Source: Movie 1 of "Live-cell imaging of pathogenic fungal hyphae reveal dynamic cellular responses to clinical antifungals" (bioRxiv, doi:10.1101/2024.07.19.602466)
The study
The authors grow hyphae of Aspergillus fumigatus and Candida albicans in microfluidic chambers, perfuse them with Caspofungin (acts on the cell wall) or AmBisome (liposomal Amphotericin B, targets membrane ergosterol), and film them over hours.

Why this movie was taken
It is the main A. fumigatus comparison. Spores of strain ATCC 46645 expressing cytosolic YFP were pre-germinated for 8-10 h at 37 °C in RPMI-MOPS medium. Three synchronised columns: no drug (green, left), 0.5 µg/ml Caspofungin (red, middle), 0.125 µg/ml AmBisome (amber, right). The colours are pseudocolours for the same cytosolic YFP. Top row: fluorescence, projected from confocal stacks of 7 slices 3 µm apart; bottom row: transmitted light. One stack every 15 min, clock in hh:mm, 00:00 to 08:00. After 2 h in drug-free medium, fresh medium or drug is perfused; a 'Drug added' label appears in the drug columns. Letters a-g mark individual hyphae discussed in the paper. Scale bars 10 µm; their drawn length differs between columns.

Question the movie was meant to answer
How do growth, shape, internal structure and cytosolic fluorescence of the hyphae behave over time with each drug, compared with no drug?

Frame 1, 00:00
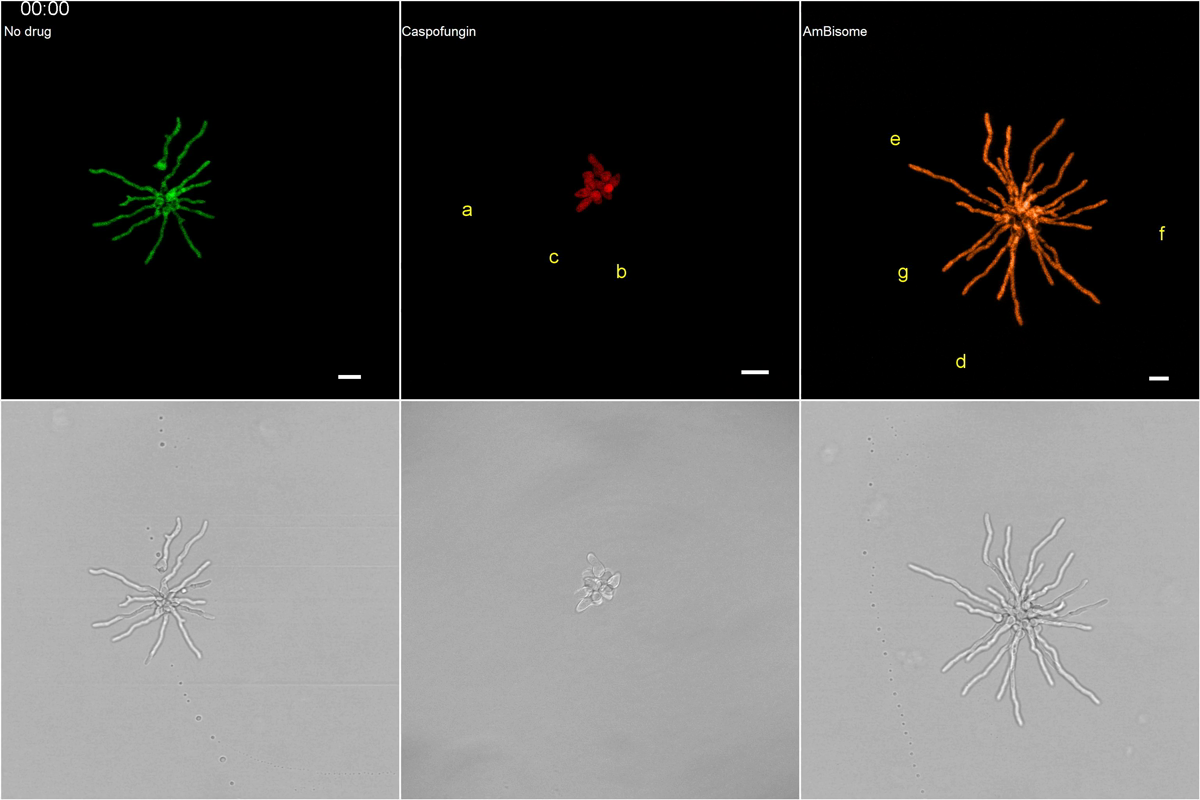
Each colony is a clump of *Aspergillus fumigatus* conidia that have germinated together and are sending hyphae outward. A hypha extends only at its tip: from other work, motors carry vesicles to the apex, where β-1,3-glucan synthase and chitin synthases build new wall that turgor stretches before it stiffens. Septa divide the tube behind the tip, with pores that keep the cytoplasm continuous until they are plugged. Caspofungin blocks glucan synthase, so it should hit hardest where wall is being made, at tips and septa. Amphotericin B binds ergosterol and makes the plasma membrane leaky, so it could threaten any compartment. Cytosolic YFP reports a retained, intact cytoplasm; its loss would suggest lysis or leakage, though bleaching or quenching could also dim it.

No drug is present yet, and all three colonies look healthy, with YFP filling slender hyphae out to their tips and smooth outlines in transmitted light. They differ in age, however: the control and AmBisome colonies already radiate long, mostly unbranched hyphae, whereas the caspofungin colony is swollen conidia with stubby germ tubes, and hyphae a–c have yet to reach their labels. Each colony's first two hours are therefore its fairest baseline.

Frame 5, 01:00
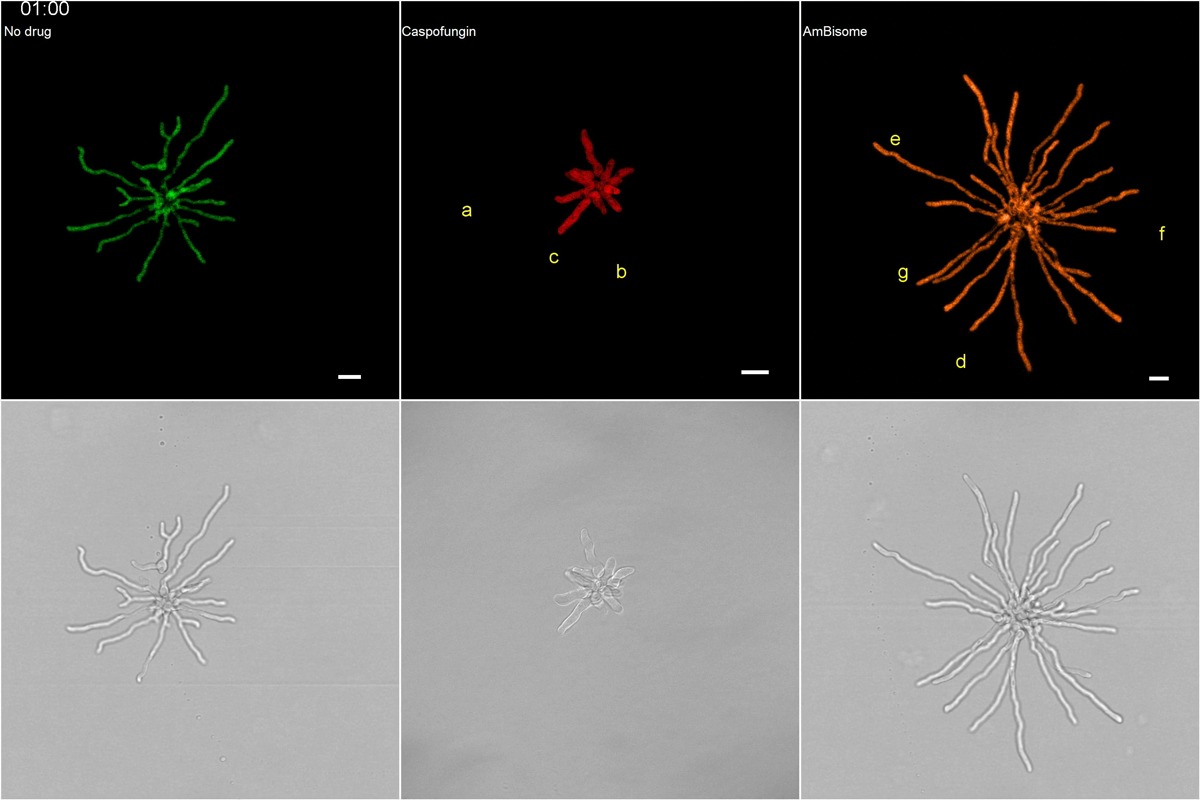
All three colonies are in drug-free polarised growth: each hypha adds wall at its apex while the older tube behind keeps its shape. In most 15-minute steps the fastest tips advance about 4–5 µm in the AmBisome colony and 2–4 µm in the other two. The caspofungin colony, where swollen conidia have turned into distinct germ tubes and the longest approaches c, therefore extends about as fast as the control although it is younger. The step ending at 01:00 is about twice as long as the others in the control and AmBisome colonies, but not clearly so under caspofungin. All their tips lengthen together, so this probably reflects a longer wait between recordings, and hourly totals (about 15–17 µm control, 21–25 µm AmBisome, 11 µm caspofungin) exaggerate the difference.

The control is also making new growth sites: a lateral stub has lengthened, and a hypha near the top now ends in a fork.

In the AmBisome colony, YFP becomes mottled behind the tips and patchier in the conidia, while the apices stay well filled. Enlarging vacuoles that exclude YFP probably explain this. It precedes drug, so patchiness alone cannot later be read as damage.

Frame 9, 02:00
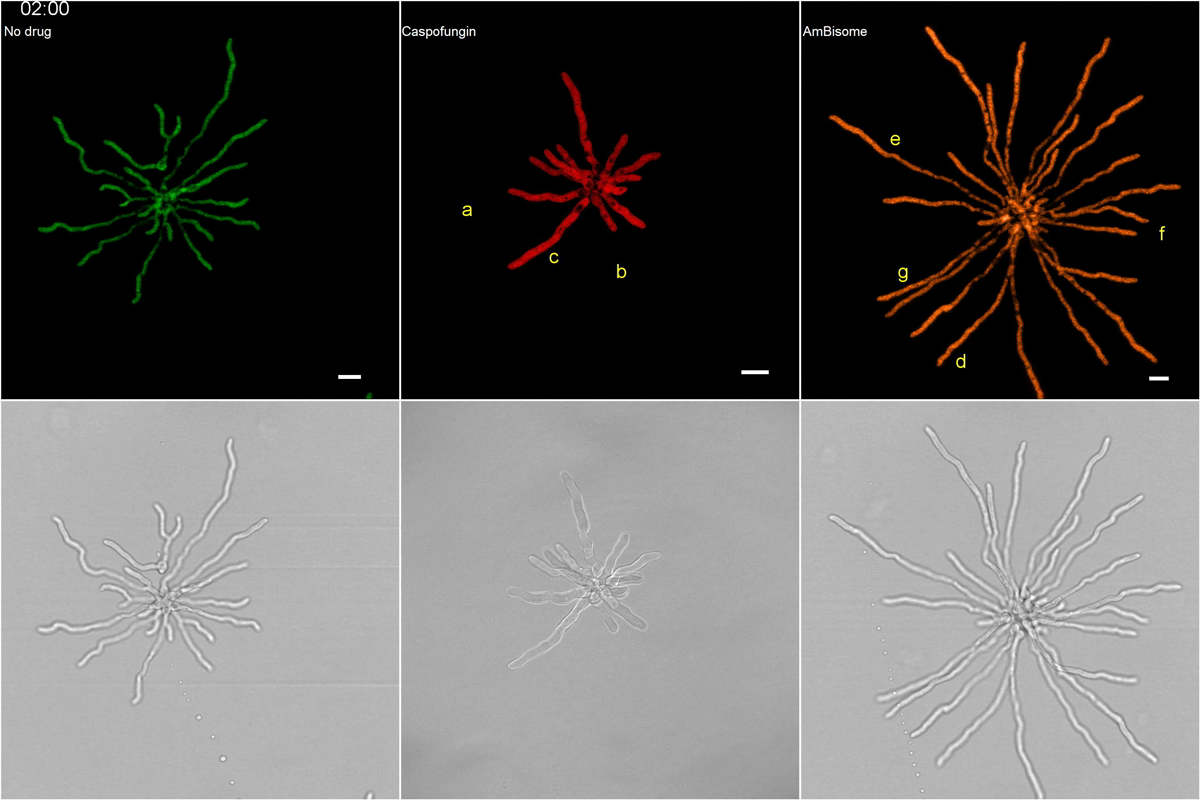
All three colonies are still in healthy polarised growth, and the caspofungin colony has accelerated past the control. Its longest germ tubes, including the one at c, advance about 25 µm in this hour, over twice their earlier rate, in even steps of about 5–7 µm. This fits maturation: a longer tube probably gives its apex more cytoplasm to draw vesicles from. The fastest control tips advance 18–21 µm and AmBisome-column hyphae, including d and e, about 25–33 µm. In both of those colonies, however, the step ending at 02:00 is again two to three times the others, probably another recording gap, so their true hourly rates are lower.

In the control, the lateral stub is becoming a hypha, while at the upper fork one arm lengthens and the other barely moves, perhaps because the two apices share a vesicle supply.

Dark gaps in YFP now spread along older tube segments in both the control and AmBisome colonies, while their tips stay filled. That fits ordinary vacuolation with age, in tubes whose outlines remain intact. With no drug label yet, these rates and patterns are the baseline for each colony.

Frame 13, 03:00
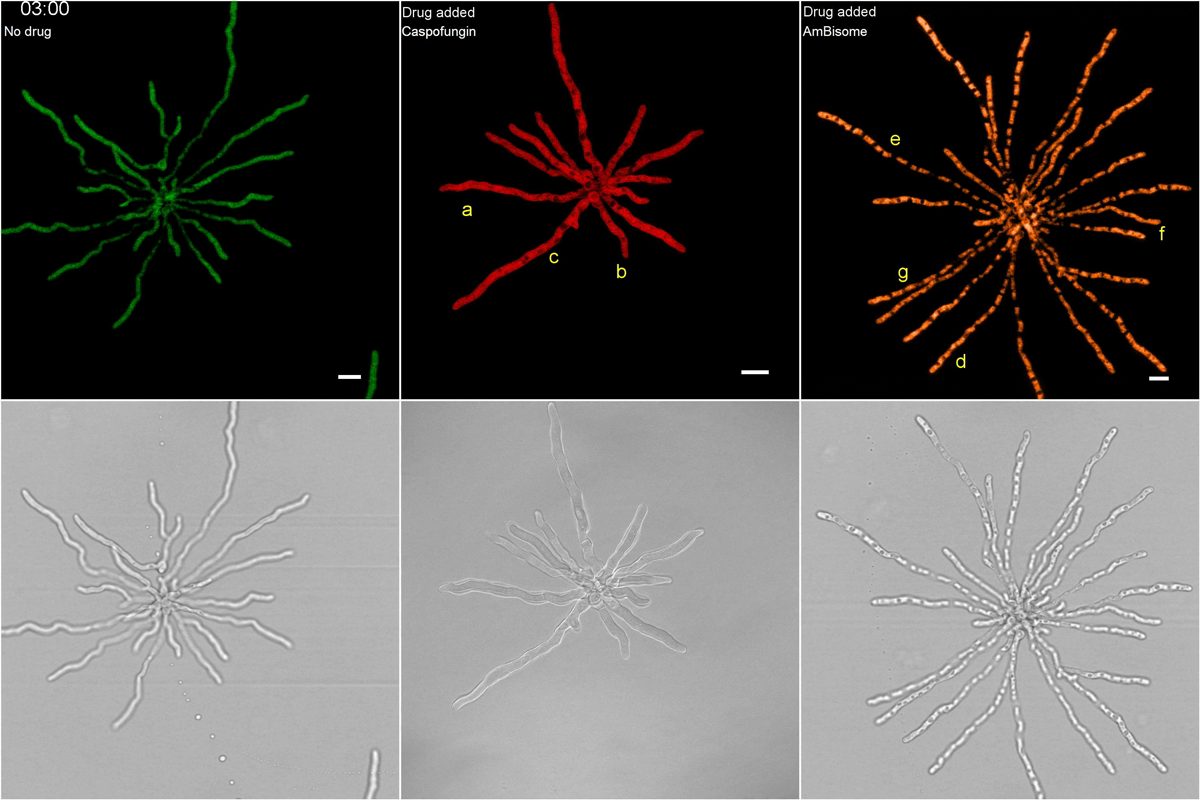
Amphotericin B stops tip growth before it visibly disrupts the cytoplasm. Hyphae in the AmBisome colony, including d and e, advance only about 2–6 µm by 02:15 and then not at all. Sharp YFP-free gaps then multiply along the tubes and into the tip regions, which had stayed filled at baseline, while transmitted light turns granular; the uppermost hypha and e show this early. The spread and speed argue against ordinary ageing. In other work, amphotericin B enlarged A. fumigatus vacuoles within an hour (PMC11539212). Probably ion leakage and ergosterol binding upset turgor and vacuoles, and swelling compartments squeeze the cytosol into brighter islands. Retained YFP and intact outlines argue against widespread lysis so far.

The caspofungin colony shows no growth penalty yet: a and c extend about 25 µm, b about 10 µm, and a side bud emerges near the base of c. Existing glucan and continuing chitin synthesis may support these tips while the drug takes hold. YFP gaps increase modestly in older segments.

Control tips keep advancing, by 2–5 µm in most 15-minute steps, so medium exchange alone does not arrest growth. Their longer step at 03:00 probably spans another recording gap.

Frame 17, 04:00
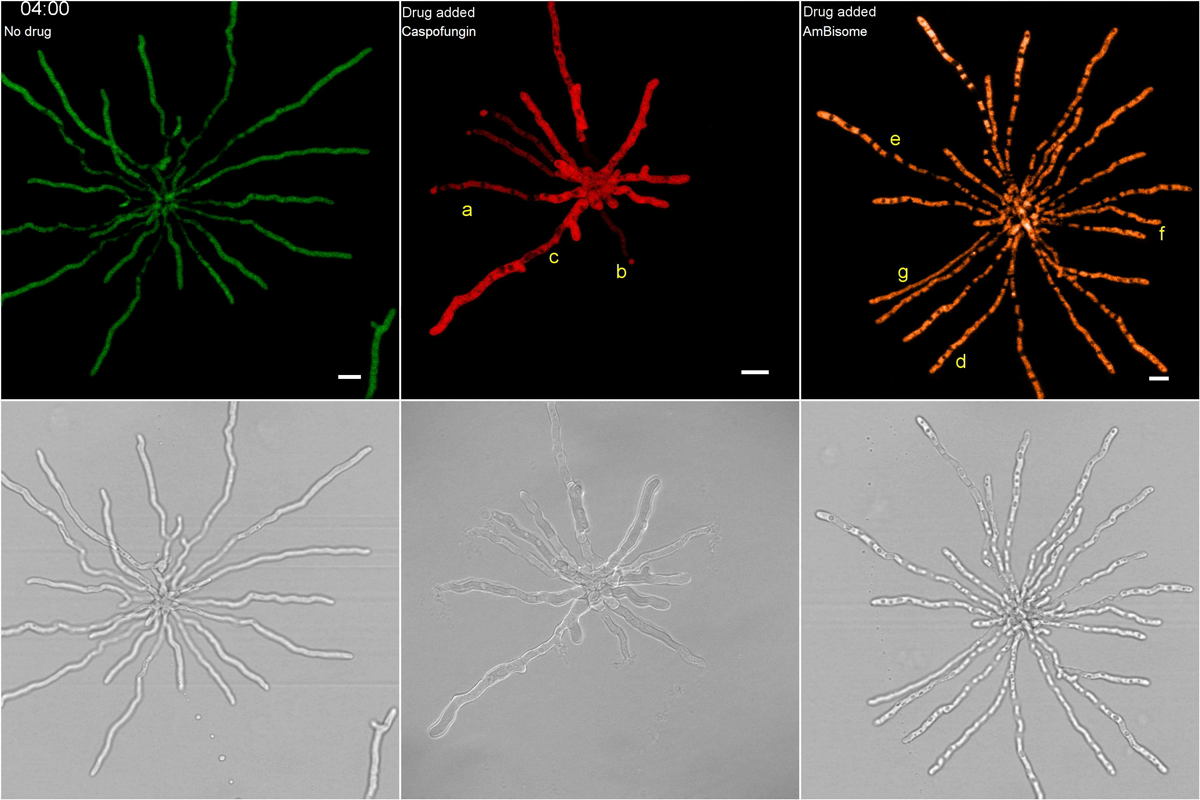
Caspofungin now bursts individual compartments abruptly, and some start to refill at once. By 03:15, a and b lose most of their YFP within one frame, each leaving a bead at the apex and debris beside it in transmitted light, probably cytoplasm pushed by turgor through wall weakened where glucan synthesis is blocked. Several other hyphae follow one by one. Such fast, hypha-by-hypha loss argues for lysis rather than bleaching. Bright cytoplasm stops sharply at the base of a, consistent with a plugged septum sparing its neighbour. Yet a brightens again along its whole tube by 03:30 without its tip advancing. The longest upward hypha dims at 03:30 and largely recovers by 03:45. Hypha c dims in a proximal segment at 03:45, where debris escapes beside its wall, and mostly refills by 04:00. A burst is therefore not always fatal; the wound probably reseals. The distal part of c stays bright, but its tip widens and slows almost to a halt. Short side buds show that surviving compartments still start growth.

AmBisome hyphae remain arrested and retain YFP. Most stay in islands, but g becomes nearly even between 03:45 and 04:00, perhaps because its vacuoles collapse.

Control tips advance about 4–7 µm per 15 min; the final 10–17 µm step probably spans another recording gap.

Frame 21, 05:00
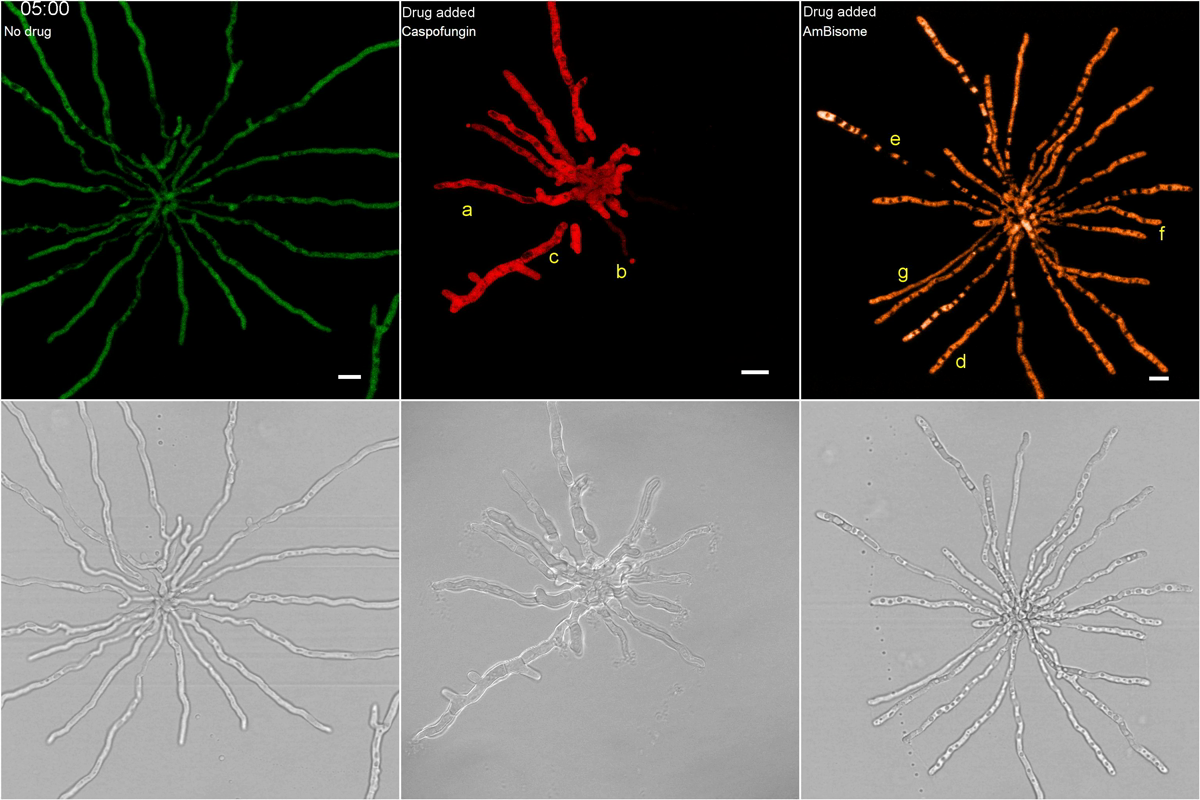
Caspofungin-treated hyphae now both lyse and recover. The two long hyphae on the colony's right side lose YFP by 04:15, and a third by 04:45. A dark cross-wall becomes visible near c's apex by 04:30, and at 05:00 c loses everything beyond it, together with the link to the colony centre. A bright island with sharp ends and a separate side branch remain. Plugged septa probably protect these pieces, which keep their turgor, and the island grows side branches.

Meanwhile a and its two upper neighbours brighten steadily. Cytosol returns along the whole tube at once, rather than behind a new tip advancing inside the old wall, so resealing and refilling explain this better than regrowth within an empty compartment. The lysed tube of b stays dim, but a short bright sprout appears at its living base.

AmBisome tips remain arrested. A hypha at the top evens out by 04:45 and loses granularity, perhaps as its vacuoles collapse, whereas YFP in e and a hypha between g and d condenses into brighter islands by 05:00, suggesting squeezed cytoplasm. Neither outcome shows renewed extension.

Most growing control tips advance about 3–8 µm per 15 min, then roughly twice that in the last step, probably another gap, and new lateral branches emerge.

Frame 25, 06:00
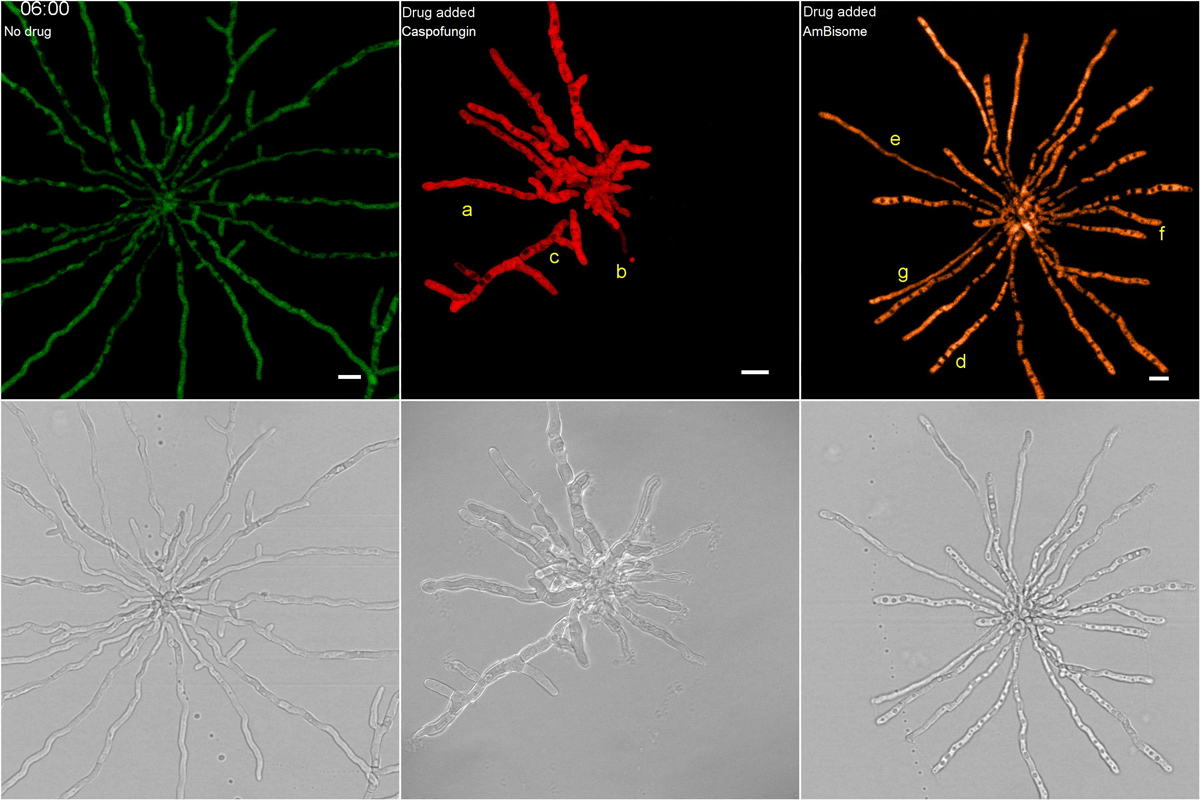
Caspofungin-treated hyphae resume growth while lysis continues locally. Hypha a extends about 5 µm beyond its old apex and its two refilled upper neighbours about 7–8 µm, so their compartments again hold enough turgor to build tips, still well below the control rate. In c's island, one side branch bursts at its tip by 05:30, leaving debris, and its adjoining segment dims too. The segment refills by 05:45 while the branch stays dim, as if cytoplasm flowed back behind a plug, and other branches lengthen. The isolated side branch near c's base sends a narrower tip backward about 5 µm, inside the wider walls of the emptied tube that had joined c to the colony. This is new polarised growth from behind a septum, not refilling. Short branches crowd the colony centre, and the sprout at b's base lengthens about 6 µm while b's lysed tube stays dim.

Amphotericin B acts in stages in some hyphae. Hypha e and one at the upper right pass from bright islands to even YFP by 05:30 and 05:45, losing granularity in transmitted light. Vacuole rupture may let compartments mix; YFP is probably too large for amphotericin pores. Without renewed extension, evenness is not evidence of recovery.

Control tips advance about 5–8 µm per 15 min, apart from a doubled last step, and initiate several lateral branches.

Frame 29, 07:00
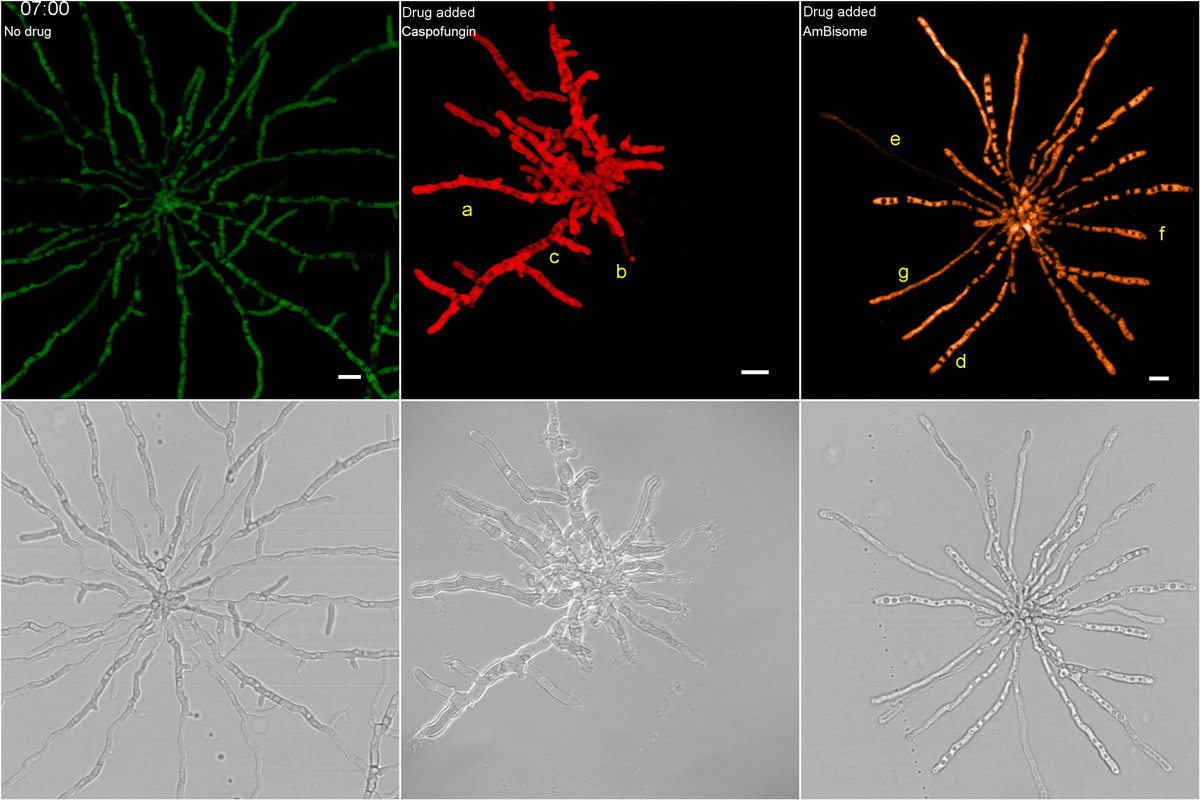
Amphotericin B-treated hyphae now lose their cytosol, by two routes. Hypha e, already even, fades progressively to near invisibility, consistent with slow leakage or YFP degradation. Others darken within one frame while still vacuolated: the distal part of a lower-right hypha by 06:30, the upper hypha at f by 06:45, then g's neighbour and the longest lower hypha by 07:00, suggesting sudden membrane failure. The lower-right hypha stays bright behind a sharp boundary, so a plugged septum probably limits some losses. Wall outlines persist in transmitted light. Hypha d stays fragmented, g stays even and bright, and no tip resumes growth.

Caspofungin-treated compartments keep lysing while neighbours regrow. From c's apical septum, bright cytoplasm advances about 13 µm as a new tip inside its emptied apical tube. By 06:15 the longest upward hypha loses its distal segment, and the upper-left hypha its proximal compartment; the latter's isolated distal part extends at its tip by about 10 µm and sends a similar outgrowth from its cut base. One of c's branches empties while a branch beside it lengthens. An upper neighbour of a loses its distal compartment by 07:00, so its recovery was temporary; a itself buds laterally.

Control hyphae branch profusely.

